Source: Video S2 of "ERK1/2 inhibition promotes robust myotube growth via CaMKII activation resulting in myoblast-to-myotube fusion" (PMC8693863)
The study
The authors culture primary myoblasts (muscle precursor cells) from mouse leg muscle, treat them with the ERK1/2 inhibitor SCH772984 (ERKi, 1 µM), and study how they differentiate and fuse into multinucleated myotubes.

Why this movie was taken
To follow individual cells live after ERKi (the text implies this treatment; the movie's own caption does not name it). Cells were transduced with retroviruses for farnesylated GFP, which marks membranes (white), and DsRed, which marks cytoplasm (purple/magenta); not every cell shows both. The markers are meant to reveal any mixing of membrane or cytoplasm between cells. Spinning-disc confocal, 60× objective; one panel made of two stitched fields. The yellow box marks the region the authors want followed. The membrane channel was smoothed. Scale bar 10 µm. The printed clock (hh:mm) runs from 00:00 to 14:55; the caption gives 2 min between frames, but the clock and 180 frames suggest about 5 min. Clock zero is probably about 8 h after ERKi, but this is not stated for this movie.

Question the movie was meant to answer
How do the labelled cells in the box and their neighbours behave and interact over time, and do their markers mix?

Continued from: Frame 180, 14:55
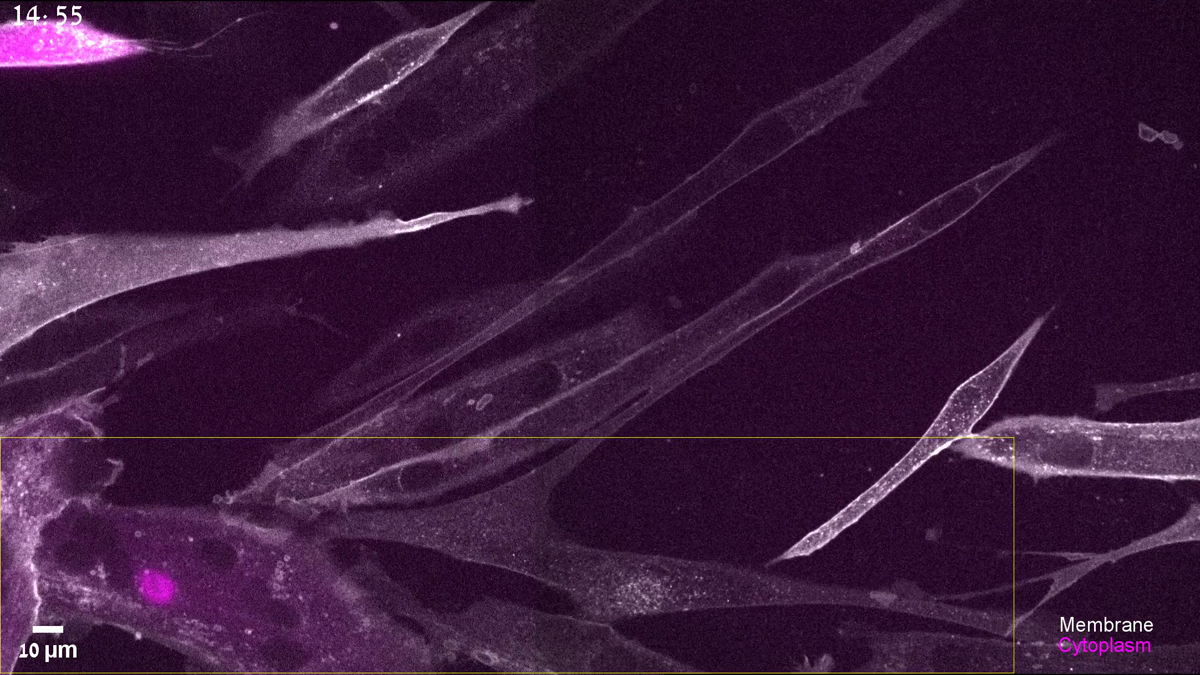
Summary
Myoblasts treated with ERK inhibitor crawl, adhere, align and join selectively into one growing multinucleated cell. DsRed entering a new cell reports an open cytoplasmic connection; the pores themselves were never resolved. A dim DsRed cell, apparently already binucleate at 00:00, fused with a GFP-rich cell at 01:00–01:25: one gained DsRed as the other lost about a third of its own, and GFP then crept back along the donor's membrane. Nearly seven hours without another detected fusion followed. From 00:00 to 08:40 a strongly labelled cell crawled over the pair, retracted and left without detectable mixing. Then came a burst: an unlabelled cell beside the arm's nucleus very probably at 08:10, one at the far end at 08:30, another there probably at 09:25–09:35, and the dim GFP-labelled cell at 09:45–09:50, after over an hour of bright membrane contact. About seven nuclei then shared the cytoplasm, matching the count of partners. They redistributed, then crowded together as the syncytium shortened from about 12:45. A further fusion, with a partner largely out of view, probably diluted its DsRed at 14:00–14:15. Many other cells touched for hours but stayed separately outlined.

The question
The movie answers it: the boxed cells and several neighbours mix both markers, while most neighbours do not. Cytoplasm mixes first: DsRed filled the far-end partner within one 5 min step and the dim GFP-labelled cell within about 10 min, but took about 25 min through the first pair's narrow bridge. Membrane mixes more slowly: GFP spread as a gradient along the formerly GFP-poor dim cell over more than an hour, and roughly doubled in the far-end partner by 09:15. Where both partners already carried GFP, membrane mixing cannot be tracked. The 08:10, 09:25–09:35 and 14:00–14:15 events are less certain, because spreading or overlap could contribute. Without an untreated control here, this movie cannot show that ERKi caused fusion.

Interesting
1. One nucleus is DsRed-rich from 00:00 to 14:55 while the others stay DsRed-poor, even when the cytoplasm around it is diluted. DsRed tetramers may be too large to cross nuclear pores freely, so this nucleus could preserve its cell of origin, and the starting cell may itself be the product of an earlier fusion. The persistence is clear; the cause is a guess. Test with a nuclear lineage label and monomeric or photoconvertible reporters.

2. All detected fusions add to one syncytium, and their timing is uneven: one, then a long pause, then probably four in about 100 min. This looks like a nascent myotube that becomes strongly fusogenic later. If clock zero is about 8 h after ERKi, the burst falls near 16–18 h, just before or at the start of the 18–24 h in which such cultures form myotubes [PMC10912675]. Confidence is low to moderate, because this is one syncytium and fusion between GFP-only cells would be missed. Test with differently coloured populations, comparing fusion rates for mononucleated and multinucleated partners over time.

3. GFP-bright contact preceded one fusion, yet similar junctions elsewhere persisted or unzipped. GFP-ringed vesicles were already present, then multiplied after that fusion. Apposition may therefore be insufficient, and vesicles may retrieve interface membrane. Confidence is moderate for the first, low for the second. Test with Myomaker/Myomixer imaging and a fluid-uptake dye.

